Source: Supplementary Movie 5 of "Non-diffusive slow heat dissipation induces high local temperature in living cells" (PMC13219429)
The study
The authors map temperature inside living cultured COS7 cells with a microinjected fluorescent polymeric thermometer (FPT) and high-speed fluorescence lifetime imaging. They heat a small spot with a focused 1480 nm infrared laser and study how temperature inside the cell varies in space and time.

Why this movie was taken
It is one of three movies with different heating durations (500 ms, 1 s and 5 s), with laser power adjusted for each; this is the 5 s one (0.55 mW is given for the matching figure condition). It shows a single COS7 cell containing FPT. Colour is fluorescence lifetime, from about 5 ns (dark blue) to almost 9 ns (dark red); a longer lifetime means a higher temperature. The area outside the cell is dark blue. To collect enough photons, repeated recordings of the same cell were aligned to the end of heating and averaged. Single panel; the printed clock runs from 0.000 to 10.823 s over 80 frames, about 0.14 s apart. The laser is not marked in the frames; its position and on and off times are not given. No scale bar.

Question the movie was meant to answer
How does fluorescence lifetime across the cell vary in space and time in a recording that includes 5 s of local heating?

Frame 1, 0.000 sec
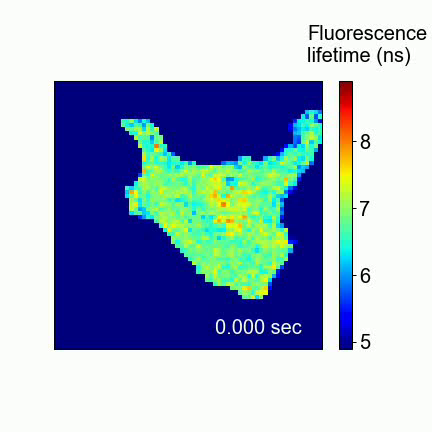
The system is a single living COS7 cell, a flat, adherent monkey kidney fibroblast-like cell, spread into a broad body with two arms. Microinjected FPT fills it as a temperature sensor. In thermometers of this type, warming makes the polymer chains dehydrate and collapse, so the water-sensitive fluorophore sits in a drier environment and its lifetime lengthens. The infrared laser heats mainly by being absorbed by water. In plain water, heat crosses about 10 µm in under a millisecond, so the experiment asks whether the crowded, membrane-filled cell interior warms and cools as simply as that.

In this frame most of the cell sits at about 6.5 to 7.2 ns, with no steep hot centre. A loose patch in the upper middle of the body is slightly longer, with scattered pixels near 8 ns. It could be the nuclear or perinuclear region, which earlier FPT work in COS7 cells found warmer than the cytoplasm, or weak heating already under way, or an effect of local surroundings on the polymer. The nucleus is not marked, so I cannot choose. Isolated extremes are probably photon noise, and the short values along the thin margins may reflect sparse signal rather than cold cytoplasm.

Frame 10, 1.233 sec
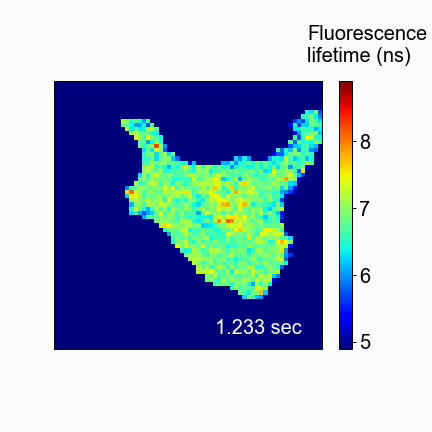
The cell holds a steady lifetime pattern over this 1.2 s: the body stays near 6.5 to 7.2 ns, and the central patch neither brightens nor spreads beyond frame-to-frame flicker. Heating that was still building up is therefore less likely. The cell is probably at its pre-heating baseline, although a weak steady state under the laser would look similar.

One correction: several extremes I called photon noise recur at the same places, including a short row near 8 ns at the lower edge of the patch, a spot in the left arm and a short-lifetime spot in the upper patch. These look like fixed features of the cell. Heat should even out across such small distances within milliseconds unless something kept supplying it, so I suspect local environment, such as organelles or crowding altering the polymer's hydration. Scattered pixels along the thin margins do come and go, as sparse signal would.

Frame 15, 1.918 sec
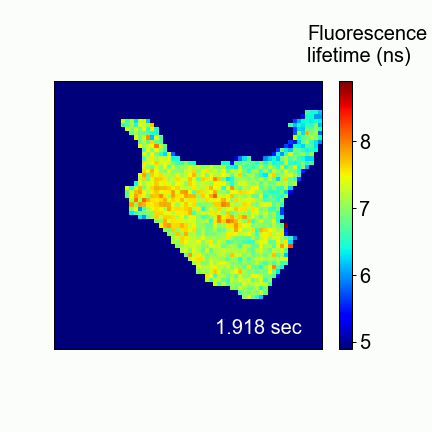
The cell has begun to warm from its left side, almost certainly because the infrared laser has just switched on there. The lifetime pattern holds at baseline through 1.644 s and FPT in the left body lengthens by only about 0.1 ns at 1.781 s. At 1.918 s it rises from about 6.9 to 7.5 ns. The rise weakens steadily with distance: the lower body gains about 0.2 ns and the far right arm only about 0.1 ns. Water around a continuously heated spot would form such a gradient within milliseconds, so frames 0.14 s apart cannot show whether the cell is slower than water. The averaged recordings were aligned to the end of heating, so a spread in their onset probably explains the faint early rise, and this frame's level need not be final.

The earlier frames were therefore very probably a true pre-heating baseline, not a weak steady state under the laser. The central patch still stands out, with its row near 8 ns, although the strongest new warming lies to its left. That supports a pre-existing local difference, of temperature or polymer environment, with laser warming added on top.

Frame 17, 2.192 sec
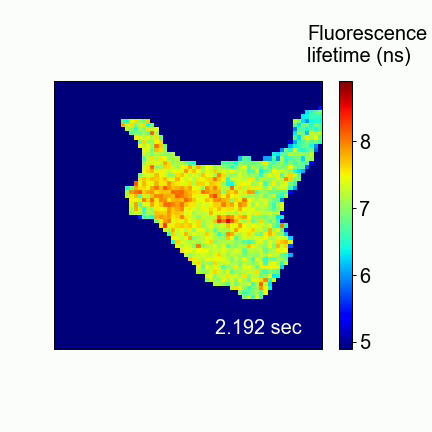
The cell is still warming after the laser's apparent onset, but much of the rise near the source came early. FPT in the left body gathers into a compact focus near 7.9 ns by 2.055 s and then changes little, while the lower body creeps from about 7.1 to 7.2 ns. The far right arm has now warmed too, from about 6.5 to 6.7 ns, so heat from the source reaches the whole cell. If 1.918 s straddled the onset, the early step could simply be the first full frame of heating. The later creep is small. It could mean slow heat spread inside the cell, but gradual warming of the surrounding medium and glass, or delayed polymer collapse, would look similar.

The central patch also climbs, its short row now reaching about 8.3 ns, and a band nearer 7.4 ns separates it from the left focus. The patch has gained only about as much as cytoplasm at the same distance from the focus, so it is not a second heat source: a pre-existing local difference persists beneath a smooth laser gradient. Lifetime alone cannot separate temperature from polymer environment there.

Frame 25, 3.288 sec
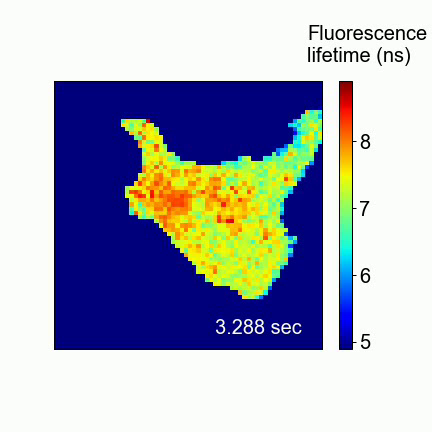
The whole cell keeps warming slowly under what is presumably continuous laser heating. Between about 2.1 and 3.3 s, FPT lengthens by about 0.12 to 0.18 ns nearly everywhere, and by about 0.25 ns only at the very centre of the left focus, which reaches about 8.1 ns. The lower body rises to about 7.3 ns and the far right arm, still coolest, to about 6.9 ns. The rise persists over several frames, so a real slow phase is likely.

Heat spreading through plain water should set up the local gradient far faster. A slow gain of similar size near and far from the laser is what gradual warming of the medium, the glass or the whole cell would add. Heat held only at the heated spot would not raise the far arm equally. The small excess at the centre leaves room for some local retention or delayed polymer collapse, unless FPT simply responds more steeply at higher temperatures.

The central patch also warms, while its brightest row reaches about 8.3 to 8.5 ns and the cooler band beside the focus persists, so the local differences have not evened out.

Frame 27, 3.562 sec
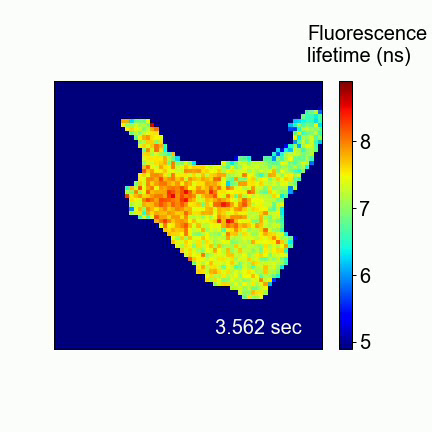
The heated cell is now close to a thermal plateau, where the heat it absorbs is nearly balanced by heat lost to the surrounding medium and glass. FPT at the left focus stays near 8.1 ns, the lower body near 7.3 ns and the far right arm near 6.9 ns; differences over these 0.27 s are no larger than flicker. Any remaining slow rise is too small to see here. A standing gradient is expected around any continuously heated spot, even in water, so the plateau itself does not show that the cell holds heat unusually well. Cooling after the laser stops would be a better test.

The short-lifetime spot in the upper central patch has warmed with its surroundings, from about 6.3 ns at rest to about 6.7 ns, and keeps its contrast with neighbours near 8 ns. Conduction should erase so sharp a temperature step, so local polymer environment, such as an organelle or crowding, is the likelier cause.

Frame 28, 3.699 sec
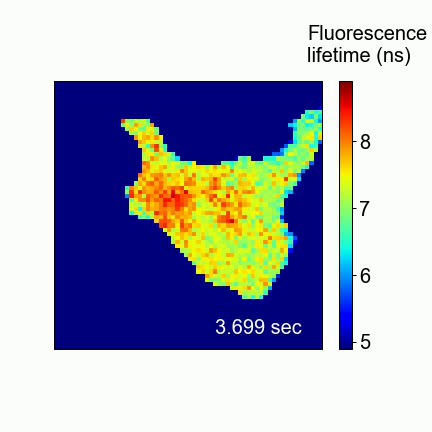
The cell stays near its thermal plateau, with heat arriving from the presumed laser spot roughly matched by heat lost to its surroundings. FPT in the core of the left focus reads slightly longer, averaging about 8.2 ns in a tighter cluster, but one 0.14 s step of this size is close to flicker and does not by itself show renewed warming. The lower body stays near 7.3 ns and the far right arm is still coolest, near 6.9 ns, so the gradient across the cell is unchanged.

The second peak in the central patch also persists, with its lower row again near 8.3 ns and the lower-lifetime band still between it and the focus. The short-lifetime spot in the upper patch is shallower here, near 7 ns, but still lies below its neighbours. Photon noise can easily produce such a one-frame change, so nothing suggests that the spot has moved. The row and the spot both point to lasting local differences, though they still cannot separate temperature from polymer environment.

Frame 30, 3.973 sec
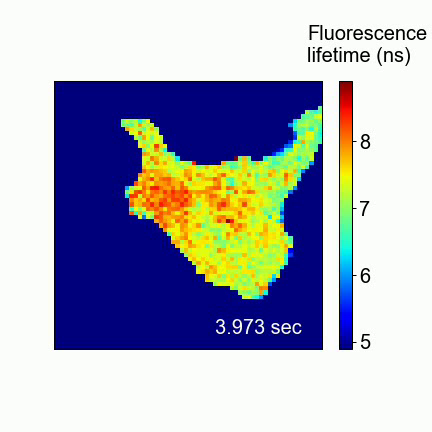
The cell remains on its thermal plateau, and the gradient away from the presumed laser spot has not measurably changed over these 0.27 s. The tight core that FPT reported in the left focus at 3.699 s has loosened into a broader, more even area near 8.0 to 8.3 ns, so its tightness was flicker. The lower body stays near 7.3 ns and the far right arm near 6.9 to 7.0 ns.

The short-lifetime spot in the upper central patch is deeper again at the same place, near 6.6 to 6.8 ns in 3.836 and 3.973 s, as expected of a fixed local feature read through photon noise. The long-lifetime row also stays in place, although its individual pixels vary. Neighbouring differences that outlast about 2 s of heating are hard to explain by conduction alone; local polymer environment is a plausible cause, but lifetime alone cannot prove it.

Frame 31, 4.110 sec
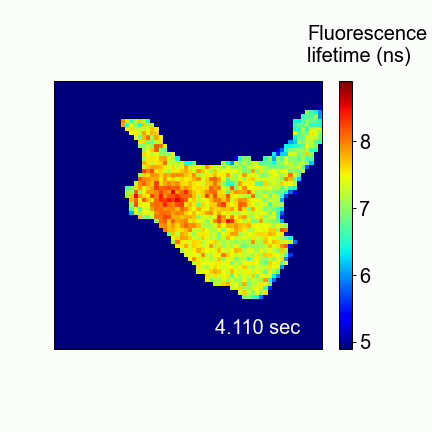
The cell stays on its thermal plateau, with heating and heat loss still roughly balanced about 2.2 s after the apparent laser onset. FPT in the left focus again reads longest in a small core, about 8.2 to 8.5 ns, while pixels in the small lobe at the cell's left edge fall to around 7.4 ns. Neither change exceeds what earlier frames gained and lost again, and the lobe is thin margin where signal is probably sparse. The lower body remains near 7.3 ns and the far right arm is still coolest, near 6.9 ns, about 0.4 ns above its resting level, so heat is not visibly spreading further through the cell.

The central patch keeps both its row near 8.3 to 8.5 ns and its short-lifetime spot near 6.7 ns in the same places. This again favours fixed local differences, probably in polymer environment, over heat still evening out.

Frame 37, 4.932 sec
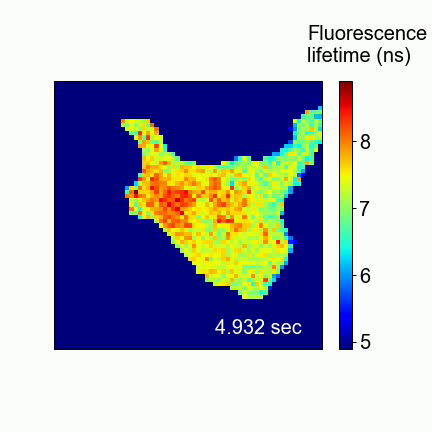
Most of the cell is still on its thermal plateau about 3 s after the apparent laser onset, losing heat to the medium and glass about as fast as it absorbs it. FPT in the lower body stays near 7.3 ns and the far right arm near 6.9 ns, so the gradient persists without the distant cytoplasm catching up. The core of the left focus, however, still creeps upward, averaging about 8.26 ns in the last frames against about 8.17 ns one second earlier. The rise is small but continues the earlier trend. Slow local warming, slow polymer change or a steeper FPT response at higher temperature could each cause it.

The central row near 8.3 to 8.5 ns and the short-lifetime spot above it both recur in place, and their frame-to-frame depth varies no more than photon noise. If heating lasts the stated 5 s, it should end near 6.9 s; whether this pattern survives cooling will help separate polymer environment from laser-supplied heat.

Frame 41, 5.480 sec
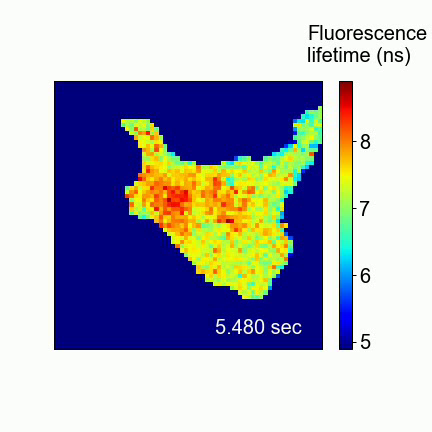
The cell holds its thermal plateau about 3.6 s after the apparent laser onset, with no net gain of heat large enough to resolve within this 0.55 s. FPT in the core of the left focus averages 8.24 to 8.29 ns, which keeps the slightly raised level it had reached by 4.932 s; its slow creep is too small to follow over so short a time. Its longest lifetimes recur in the same compact core in every frame, which probably marks the centre of heating, although no laser marker confirms this. The lower body remains near 7.3 ns and the far right arm near 6.9 ns, as expected for a steady gradient around a continuous source.

The short-lifetime spot in the upper central patch is clear in most of these frames. With the long-lifetime row also fixed in place, the two still point to lasting local differences, probably in polymer environment, that continued heating does not erase.

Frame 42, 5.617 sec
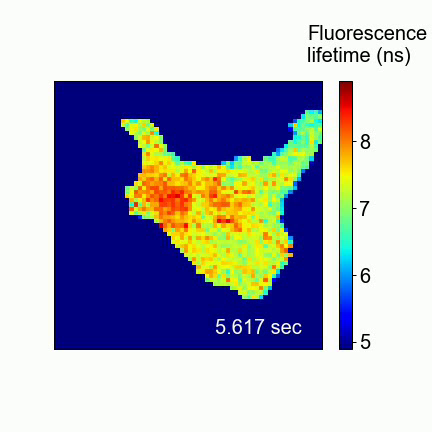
The cell stays on its thermal plateau about 3.7 s after the apparent laser onset, with heat gain and loss still balanced. FPT in the left focus reads near 8.0 to 8.5 ns over a slightly wider, more even area, but the core has loosened and tightened like this before, so one 0.14 s step does not show heat spreading. The lower body remains near 7.2 to 7.4 ns and the far right arm near 6.7 to 6.9 ns.

In the central patch the long-lifetime row persists near 8.4 ns, and the lower-lifetime band still separates the patch from the focus. The short-lifetime spot above is shallower here, nearer 7 ns, so its depth is uncertain even though its place recurs. The row therefore remains the stronger sign of a fixed local difference. While the laser keeps supplying heat, the plateau cannot tell local polymer environment from a lasting temperature difference.

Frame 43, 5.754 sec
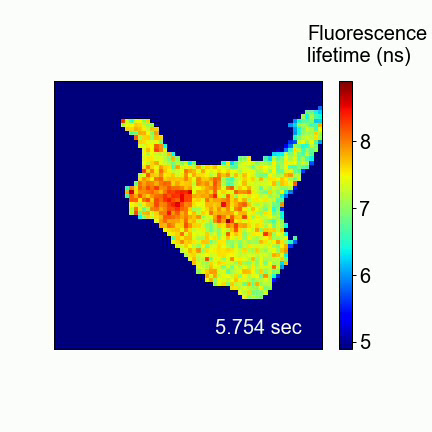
The cell remains on its thermal plateau about 3.8 s after the apparent laser onset, with heat gain and loss still balanced. FPT in the left focus keeps its core near 8.2 to 8.5 ns, and the slight widening in the last frame is not sustained, so it was flicker rather than spreading heat. The lower body stays near 7.2 to 7.4 ns and the far right arm near 6.7 to 6.9 ns.

In the central patch the long-lifetime row is broken up here: one pixel reaches nearly 8.9 ns while its neighbours sit nearer 8 ns. My notes leaned too much on the row's exact shape and peak value, which include photon noise; the recurring location is the safer evidence. The short-lifetime spot above it is clear again, near 6.8 ns. Both still fit lasting local differences, perhaps in polymer environment, but this steady heating cannot decide their cause.

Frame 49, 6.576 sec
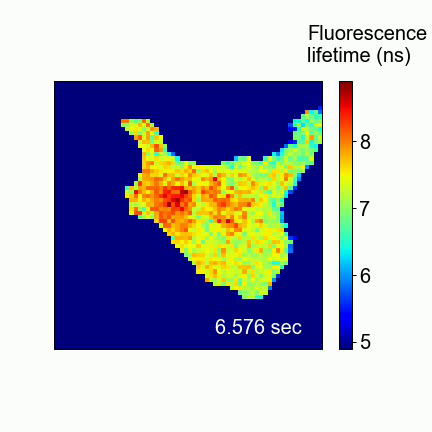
The cell is still held near its thermal plateau about 4.7 s after the apparent laser onset, and cooling has not begun, as expected if heating ends near 6.9 s. FPT in the lower body stays near 7.3 ns and the far right arm near 6.9 ns, so heat arriving there is balanced by loss to the medium and glass.

The core of the left focus is the exception: it now averages about 8.3 to 8.4 ns, with a few pixels near 8.7 to 8.9 ns, against about 8.1 ns when the plateau began. Single frames fluctuate, but the drift of about 0.06 ns per second is steady and fades within a short distance of the core. Slow local warming, continuing polymer change or a steeper FPT response in the hottest region could explain it.

In the central patch, the cluster of long lifetimes at the lower edge recurs throughout, while the short-lifetime spot is clear in most frames and shallow in the last. Both keep their positions, so the likely fixed local differences persist to almost the end of heating.

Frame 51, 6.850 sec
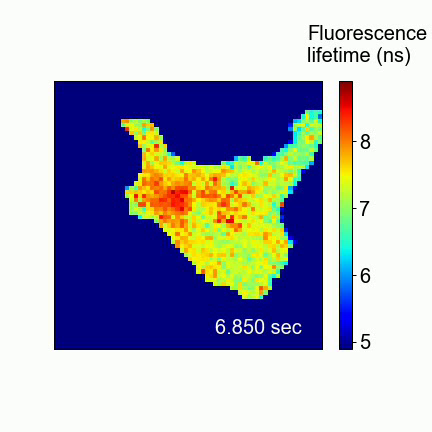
The cell is still near its thermal plateau about 4.9 s after the apparent laser onset, with heat gain and loss balanced over most of its area and no cooling visible yet. FPT in the core of the left focus averages about 8.3 ns, roughly 0.2 ns above its level at the start of the plateau, so the slow rise there has been kept even though the scattered pixels near 8.7 to 8.9 ns have thinned out. The small lobe at the cell's left edge lengthens at 6.713 s and falls back at 6.850 s, as sparse signal in thin margin would. The lower body and far right arm keep their earlier values, so about 3 s of further heating has not flattened the gradient; at the core it is slightly steeper.

In the central patch, the long-lifetime cluster at the lower edge stays in place near 8.5 ns, and the short-lifetime spot above is clear again, near 6.8 ns. If heating lasts the stated 5 s, this is about the last heated frame, and so a useful reference for judging how fast each region cools.

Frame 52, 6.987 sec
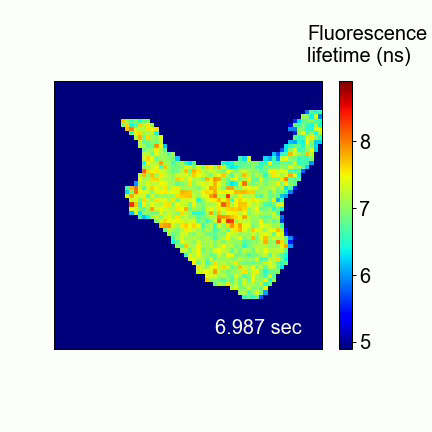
The cell has begun to cool, almost certainly because the laser has switched off, about 5 s after its apparent onset. FPT across the core of the left focus falls within one 0.14 s interval from about 8.3 to 7.35 ns, and its compact core disappears. The lower body drops less, by about 0.2 ns to 7.1 ns, and the far right arm by only about 0.15 ns, as expected where there was less laser heat to lose. This fast phase fits heat conducting into the medium and glass, as it would in plain water.

The left body still reads about 0.4 ns above its starting value near 6.9 ns, and the rest of the cell is also still above rest, by about 0.2 to 0.3 ns. That could be slowly released heat, in the cell or its surroundings, or delayed polymer re-expansion, but the frame may also include the last moments of heating, so the next frames must decide.

The central patch shortens too, by about 0.25 ns. Its lower-edge cluster drops by about the same amount, to near 8.2 ns, and still stands out, as does the short-lifetime spot. Laser heat is therefore added on top of these differences rather than sustaining them; local polymer environment is the likelier cause, though a cell-maintained temperature difference is not excluded.

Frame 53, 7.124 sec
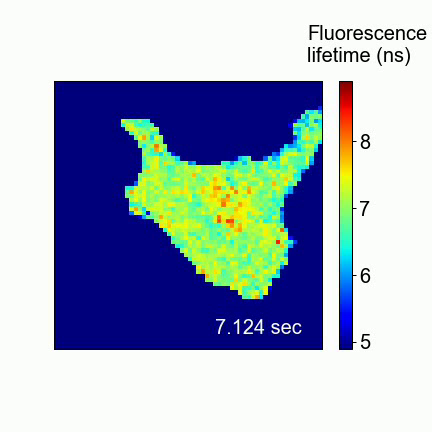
The cell keeps cooling, but this step is much smaller than the last. FPT in the left body shortens from about 7.3 to 7.1 ns, and the former focus now barely differs from the lower body, which stays near 7.0 ns. Most of the laser-made gradient has therefore gone within two frames.

What remains is warmth spread almost evenly through the cell: the former focus and its surroundings read about 0.2 to 0.25 ns above rest, and the distant cytoplasm, including the far right arm, about 0.2 ns. The larger drop on the left in this step could simply be the rest of the fast phase. The even residue is what a warm medium and glass, or heat held throughout the cell, would leave; heat stored only at the laser spot would not. Delayed polymer re-expansion also fits poorly where the far arm was heated least yet keeps as much excess.

In the central patch, the lower-edge cluster cools in step with its surroundings to about 8.2 ns and keeps its contrast. This strengthens the case for a fixed local difference that does not depend on the laser.

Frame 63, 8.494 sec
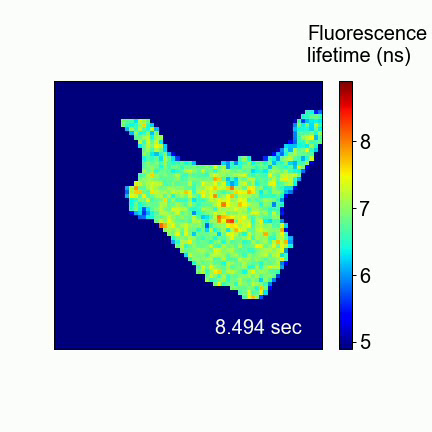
The cell completes most of its cooling in a slow tail, which has brought it close to its pre-heating state about 1.5 s after the apparent laser-off. FPT in the left body shortens gradually from about 7.1 to 6.9 ns, and the cell-wide excess of about 0.2 ns halves in roughly 0.6 s, leaving about 0.06 ns now. A frame straddling the end of heating can explain only the first step, so this longer decline makes a real slow phase likely, matching the slow rise early in heating.

The tail is shared: the lower body falls from about 7.0 to 6.9 ns and the far right arm declines with it, at about the same rate as the former focus. Its size is only slightly greater on the heated side. A shared store, such as the medium and glass or the whole cell, therefore probably supplies most of the tail, with little left for heat held at the laser spot.

The central patch keeps its lower-edge cluster near 8.0 ns and its short-lifetime spot near 6.3 ns, with the left focus gone. Both have returned to their own pre-heating values, so they belong to the cell's resting pattern, though their cause remains open.

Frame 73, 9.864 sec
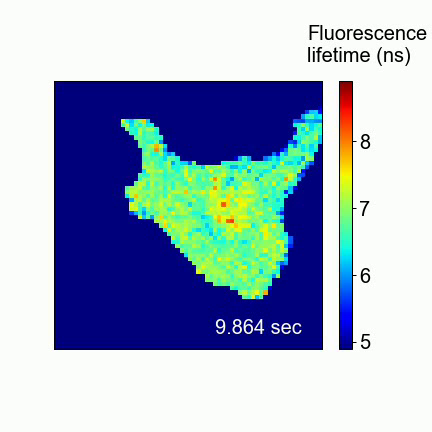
The cell is back at its resting state, and the slow cooling tail is effectively over by about 3 s after the apparent laser-off. FPT in the left body reads about 6.9 ns and the lower body 6.9 ns, both within about 0.03 ns of their starting values. The far right arm is again near 6.5 ns, as before heating. The last of the excess, about 0.06 ns at 8.5 s, faded over roughly the next second, so whatever slowed the return was exhausted within about 2 to 2.5 s. FPT's response looks reversible at this precision, with no lasting shift where heating was strongest.

The central patch keeps its lower-edge cluster, near 8.0 ns on average as before heating, and the left-arm spot noted then is again near 7.8 ns in many of these frames. The short-lifetime spot grows slightly fainter, as it has before. The recurring pattern fits fixed local polymer environments, but a cell-maintained temperature difference still cannot be excluded.

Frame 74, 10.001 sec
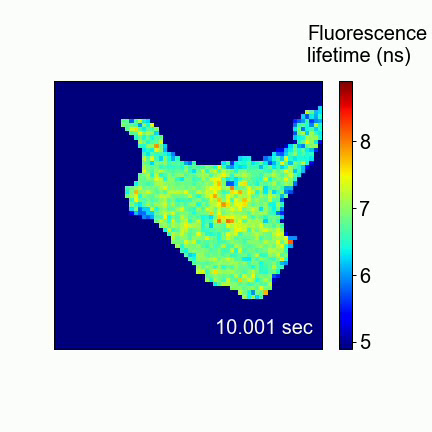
The cell stays at its resting state about 3 s after the apparent laser-off, with no further net heat loss. FPT in both the left body and the lower body remains near 6.8 to 6.9 ns, so the former heating site no longer differs from cytoplasm far from it.

The short-lifetime spot in the upper central patch, which had faded in my last note, is distinct again near 5.7 to 6 ns. Since the cell's overall temperature is steady here, its fading and return are more likely photon noise than a thermal change. The lower-edge cluster stays in place near 8.1 to 8.3 ns, and the left-arm spot near 7.9 ns also persists. Opposite extremes so close together, with no laser heat to supply them, again fit local differences in polymer hydration or crowding better than temperature, though lifetime alone cannot prove it. A new long-lifetime pixel on the thin right margin is probably sparse signal.

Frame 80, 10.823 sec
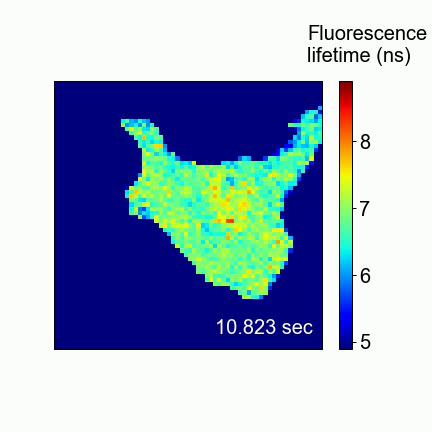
The cell stays at its resting state to the end of the movie, almost 4 s after the apparent laser-off, with no further cooling. FPT in the left and lower body holds near 6.9 ns and the far right arm near 6.5 ns, matching the levels before heating, so the slow tail has left no measurable residue.

In the central patch, the lower-edge cluster recurs, dimming at 10.138 s and returning to about 8 ns, its resting level, with the short-lifetime spot still above it. The long-lifetime pixel on the right margin is not sustained, as expected of sparse signal.

The cell thus shows fast and slow thermal responses over a resting pattern that outlasts them. Because recordings were aligned to the end of heating, the slow cooling is firmer evidence than the slow rise, which onset jitter could blur. The slow tail was nearly the same size close to and far from the laser, which favours warm surroundings or heat shared by the whole cell over heat kept at the heated spot, but this movie cannot separate those two.

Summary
The COS7 cell acts here as a thin, water-filled body that gains heat from a local infrared source and loses it to medium and glass. The injected FPT reports warming because its chains probably dehydrate and collapse, lengthening fluorescence lifetime. The cell rested mostly at about 6.5 to 7.2 ns. After a faint rise at 1.781 s, the left body warmed clearly at 1.918 s, almost certainly at laser onset. Its focus reached about 7.9 ns by 2.055 s. The whole cell then gained a further 0.12 to 0.25 ns by about 3.3 s. Most of it plateaued, with the lower body near 7.3 ns and the far right arm near 6.9 ns (6.5 ns at rest), while the focus core crept from about 8.1 to 8.3 ns by 6.850 s. At 6.987 s most of the gradient collapsed within one interval. A slower tail, about 0.2 ns across the whole cell and falling with a time constant near 0.8 s, ended by roughly 9 to 9.5 s. A longer-lifetime central patch, present before heating, outlasted it.

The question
During heating, FPT lifetime lengthened most in the left body, by about 1.4 ns at the core, and the gain declined smoothly to about 0.4 ns in the far arm, on top of an uneven resting pattern. It rose and fell in a fast step followed by a slower phase. The fast step faded with distance; the slow phase hardly did. The movie answers the descriptive question clearly at this resolution: compare 0.000 s (rest), 3.562 and 5.480 s (plateau), 6.987 s (fast cooling), 7.124 s (even residue) and 10.823 s (recovery). It only partly answers what temperature did. Frames 0.14 s apart cannot resolve millisecond conduction, the laser is unmarked, onset may be blurred by averaging, and polymer environment also affects lifetime.

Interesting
First, the slow tail was nearly as large in the least heated arm as at the focus. That points to warm medium and glass, or heat shared by the whole cell, more than to heat stored at the spot. In the paper's 0.5 s and 1 s heating movies, of other cells, the tail was shorter, as if longer heating fills a slow store. Slow polymer rehydration fits this less well: collapse and swelling of a related polymer shell take microseconds to about a tenth of a millisecond or more (PMC11029799). In the paper's liposome movie about 85% of the change came within the first few 0.07 s frames, which resembles the cell's focus. Measuring the tail in the medium beside the cell would test the surroundings directly. The continued creep of the focus core is a separate, local effect, of unknown cause.

Second, the central patch kept a long-lifetime cluster at its lower edge and a short-lifetime spot above it. Both warmed by about 0.5 ns with the laser and returned to their own resting values, near 8.0 and 6.3 ns; resting maps before and after match closely. So the positions recur, but not why. Crowding or organelles may alter polymer hydration; earlier work with a related FPT found little sensitivity to viscosity and no such pattern near mitochondria with a temperature-insensitive control polymer (PMC4333297), so cell-made heat remains possible. Organelle markers, that control polymer and metabolic inhibitors could test this here.

Third, a lower-lifetime band separated the heated focus from the central patch. It disappears when the resting map is subtracted, leaving one smooth hot spot, so it is the trough between laser warming and the resting pattern. No thermal boundary, nuclear or otherwise, is visible there.

